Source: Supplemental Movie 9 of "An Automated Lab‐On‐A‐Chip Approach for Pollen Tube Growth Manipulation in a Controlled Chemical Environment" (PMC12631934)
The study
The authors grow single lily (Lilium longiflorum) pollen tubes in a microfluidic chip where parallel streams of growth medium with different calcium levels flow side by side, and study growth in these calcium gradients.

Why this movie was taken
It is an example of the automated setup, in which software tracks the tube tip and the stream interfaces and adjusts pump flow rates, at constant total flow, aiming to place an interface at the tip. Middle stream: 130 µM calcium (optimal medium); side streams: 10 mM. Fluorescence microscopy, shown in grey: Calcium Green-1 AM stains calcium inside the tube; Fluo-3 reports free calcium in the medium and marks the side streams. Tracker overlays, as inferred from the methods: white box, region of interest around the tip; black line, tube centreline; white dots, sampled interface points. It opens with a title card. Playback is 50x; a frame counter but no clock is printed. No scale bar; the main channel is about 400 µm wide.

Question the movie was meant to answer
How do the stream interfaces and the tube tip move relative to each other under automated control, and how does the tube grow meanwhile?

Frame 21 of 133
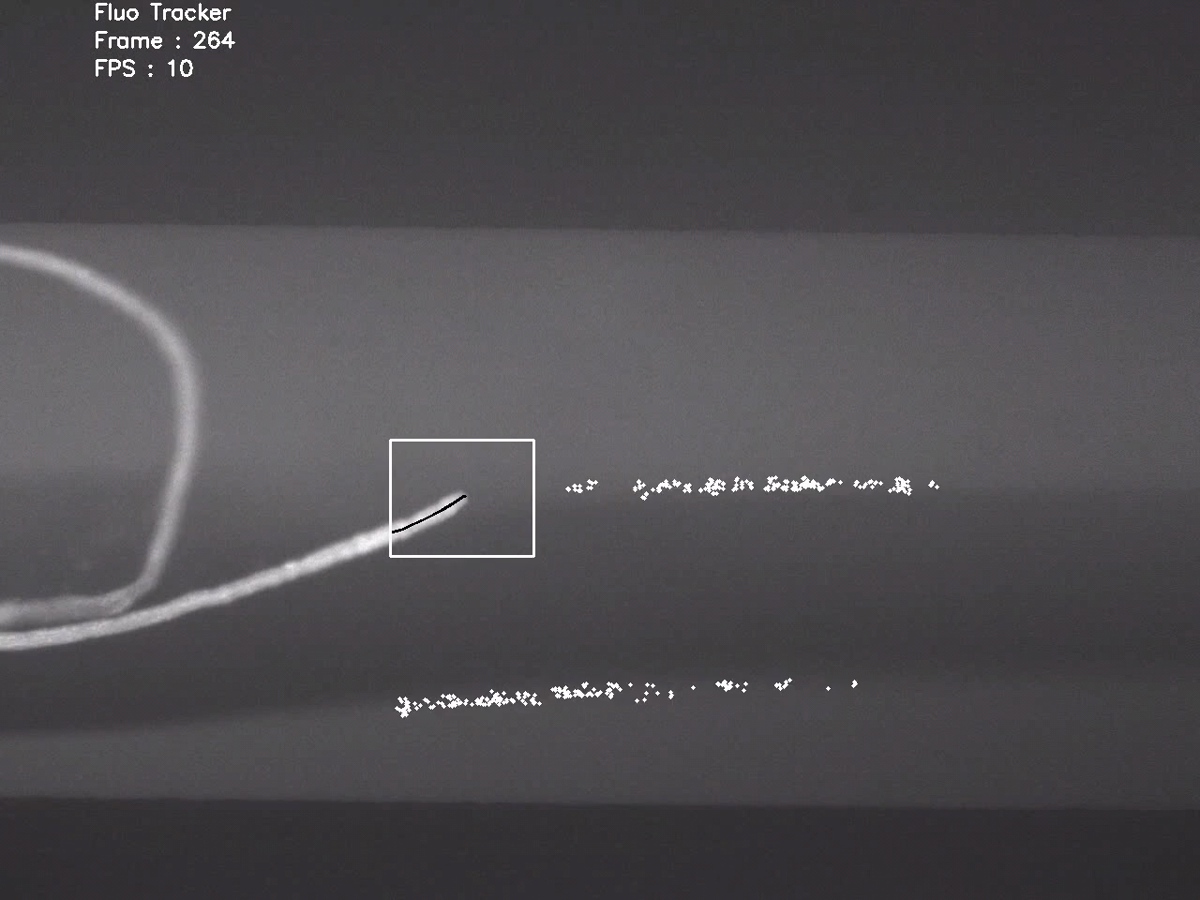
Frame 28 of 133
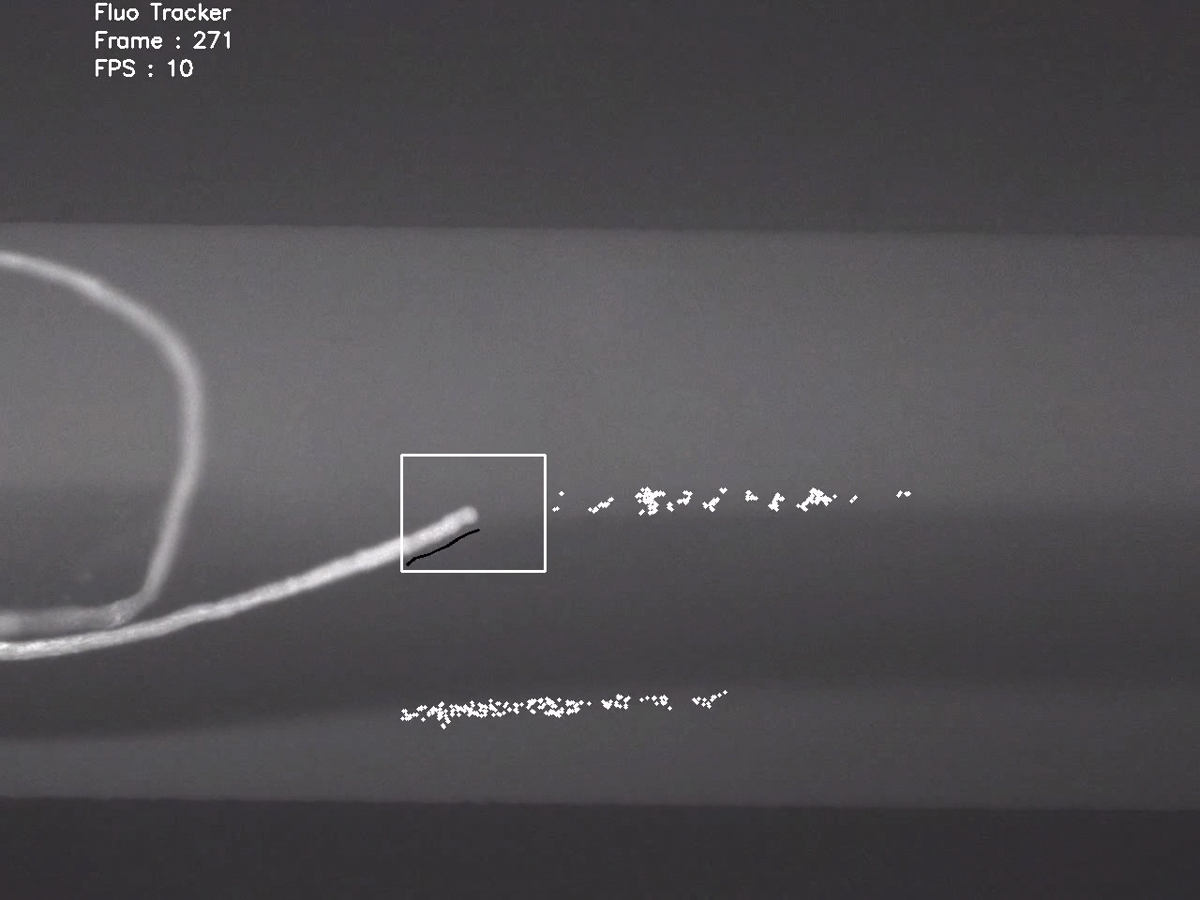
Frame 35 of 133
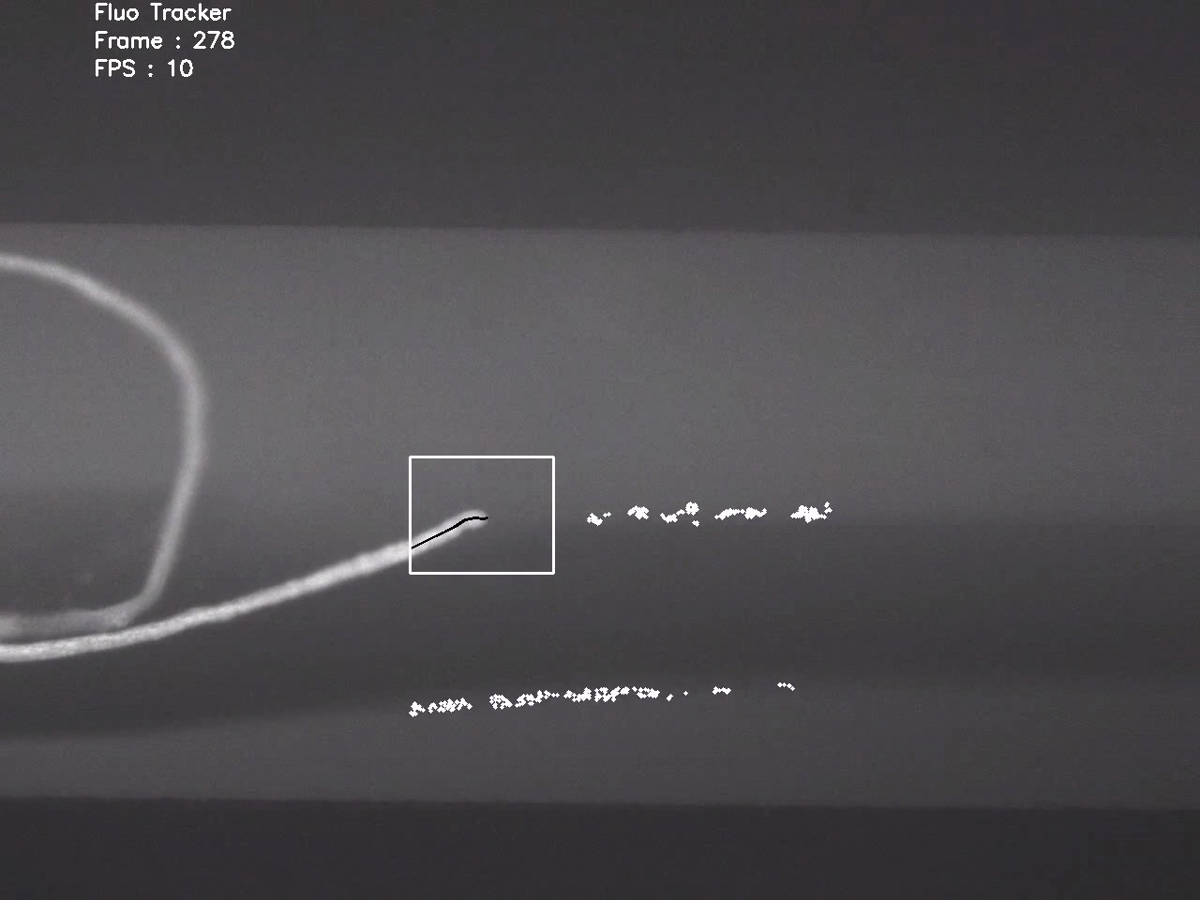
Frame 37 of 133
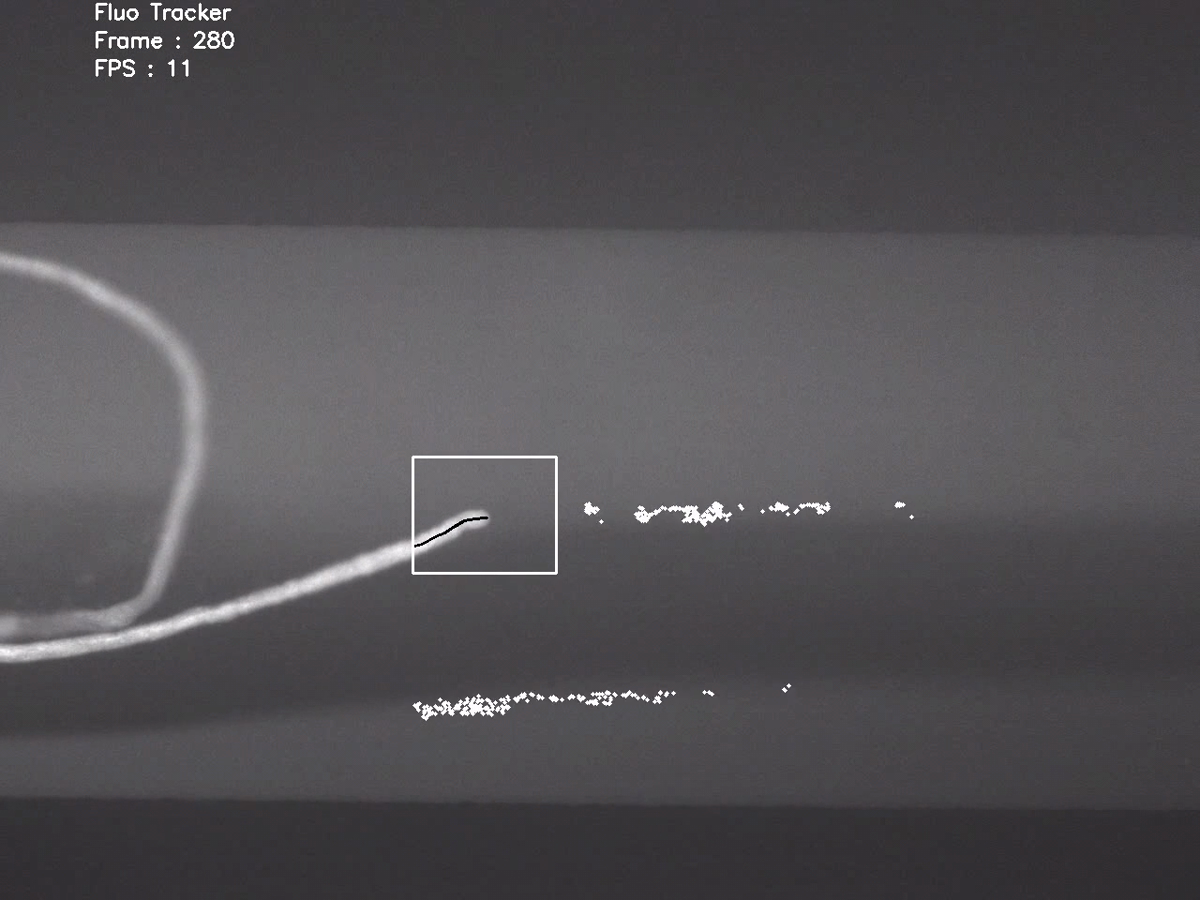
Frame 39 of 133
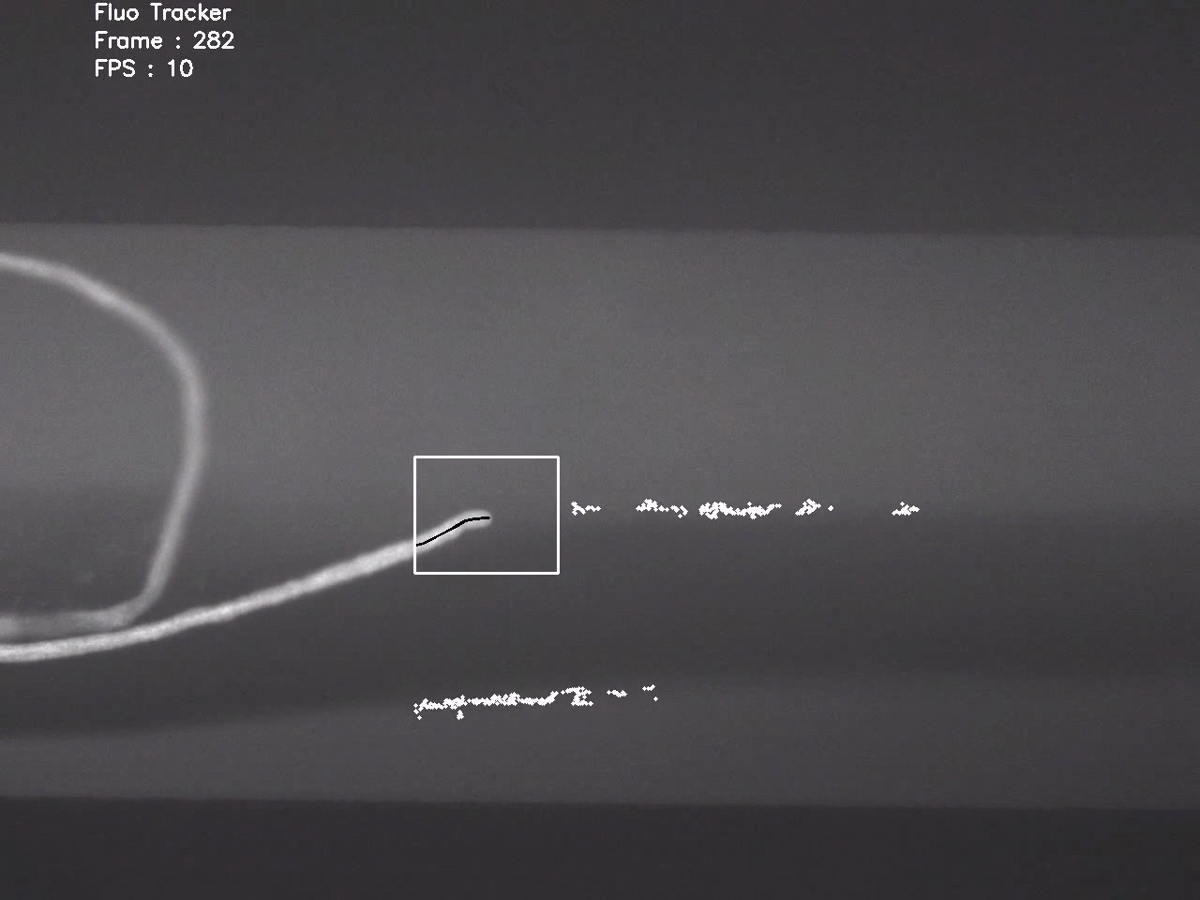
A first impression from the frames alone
The tube bends away from the 10 mM stream at first contact, and the bend becomes a permanent landmark. Seen: the apex slants about 25-30° toward high calcium up to frame 27. It runs nearly along the channel by frames 31-35, then about 5° toward low calcium. The bend stays where the apex was at the jolt while roughly 80 µm of new wall (approximate scale) is added beyond it. Established: only the apical wall yields easily, and external calcium can stiffen acidic pectin. Inference: the bend was fixed by wall assembly. However, contact with the calcium step and the sideways jolt at frame 28 nearly coincide, so this tube cannot separate a calcium-dependent turn from a mechanical one. Earlier notes report similar turns away from high calcium in companion movies, including one with little shank motion, which makes calcium the more interesting candidate.

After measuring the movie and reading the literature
Pollen tube turns from high calcium, bend stays
A lily pollen tube turned away from a calcium-rich stream and kept the bend, which is the response the source paper set out to show and plots for this same tube; whether the turn began before a sideways jolt is only suggested by the images.

What fails comes first. I tried to separate the turn from the sideways jolt at frame 28 by asking whether the turn began earlier. It did in only 9 of 30 ways of measuring it. The extreme tip (last 4-18 px) changes before the jolt in 7 of 9 variants; a longer window (6-26 px) shows none in 9, and turning there speeds up only afterwards. New growth should show at the extreme tip first, so an early start is plausible, but the tracker line covers those pixels and the shank was already drifting 3-4 px. The reader's caution that this tube cannot cleanly separate calcium from mechanics therefore largely stands.

The observation itself is sound, apart from 'first contact' and the length. A pollen tube grows at its tip, so a change of direction stays in the wall. Here the tip swings from about +28 deg (toward the 10 mM stream) to about -6 deg by frame 54, and later to about -17 deg. The bend stays where the tip was at frames 27-28 while about 93 um of tube is added. First contact is not shown: at frame 21 the tip is already about 7 um inside the high-calcium side.

Calcium avoidance remains the best explanation, about 80%, resting mainly on other tubes and the paper. Five of five tubes, this one included, end turned away from high calcium (four measured, one by eye), but these are movies chosen to show turning. One of them, Movie 11, turns about 63 deg without a jolt, in the opposite direction because high calcium is below. The paper reports 80% turning at 10 mM and none in uniform optimal medium; dye-only steps give none. It does not say whether those controls included jolts of this size. In this tube a second, 8 deg turn came with a still shank and the interface near the tip.

Other results do not fit neatly. Between frames 54 and 100 the tip sat 15-19 px from the interface, on average, without a sustained turn, though the first turn ran at similar offsets. In Movie 3 the shank moved about 15 px during the first turn, and the visible interface edge was 65-98 um away, beyond the +/-30 um simulated reach; the authors note turns at varied distances.

All of this is essentially in the source paper: Fig. 4c-d shows and plots this very tube. Wall assembly fixing the bend is established knowledge; pectin stiffening by calcium is untested. The finding is ordinary and already reported.

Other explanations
(a) Jolt or shank drift redirected the apex: ~12% as main cause, more as contributor. For: same direction and time; with the 6-26 px window turning speeds up only after frame 28; 3-4 px drift before it; Movie 3's shank moves ~15 px in its first turn. Against: 1.7 deg tilt; extreme-apex change before the jolt in 7 of 9 short-window variants; little effect of the smaller jolt (n=1); Movie 11.
(b) Passive alignment with flow: ~5%. For: the first turn brings the tip to the channel axis. Against: it overshoots to -6 then -17 deg; Movie 11 reaches 51 deg across the flow; no turning in uniform medium.
(c) Tracker or overlay artefact: <2% for the bend (raw pixels); not excluded for the timing of its onset.
(d) Dye gradient: <2%; Fig. S13b is flat.
(e) Spontaneous wandering: ~3%; 5 of 5 directions agree with the exposed flank, but these are movies the authors chose to show turning.

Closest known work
PMC12631934 (source, opened) is nearest: same tube, same turn, plotted, with controls. Left as new: only the jolt timing, which is not secure, and a small late turn. PMC8579190 (review, opened): describes a device exposing pollen tubes to a sharp laminar gradient (Sanati Nezhad 2014, not opened) and force-related direction changes (Burri 2018, not opened). PMC5371762 (passages opened): lily tubes, internal calcium and secretion; no external step or turning in the passages returned. PMC5698331 and PMC4844286: not opened, abstracts only.

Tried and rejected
Withdrawn: 'onset shown before the jolt, rate unchanged', after a check. The 0.75 deg noise figure came from a later period (frames 54-90) and one window, so it was too generous a yardstick. Upper wall edge from single frames was unreliable, replaced by a 30-frame mean. First Movie 3 script failed, redone; its interface values from frame 597 are not trusted. Movie 10 shank tracking jumped to another tube. Arc length is from a fixed image column, so bend position is good to a few px. Searches for flow-jolt or external-calcium turning papers returned only the source and general papers.

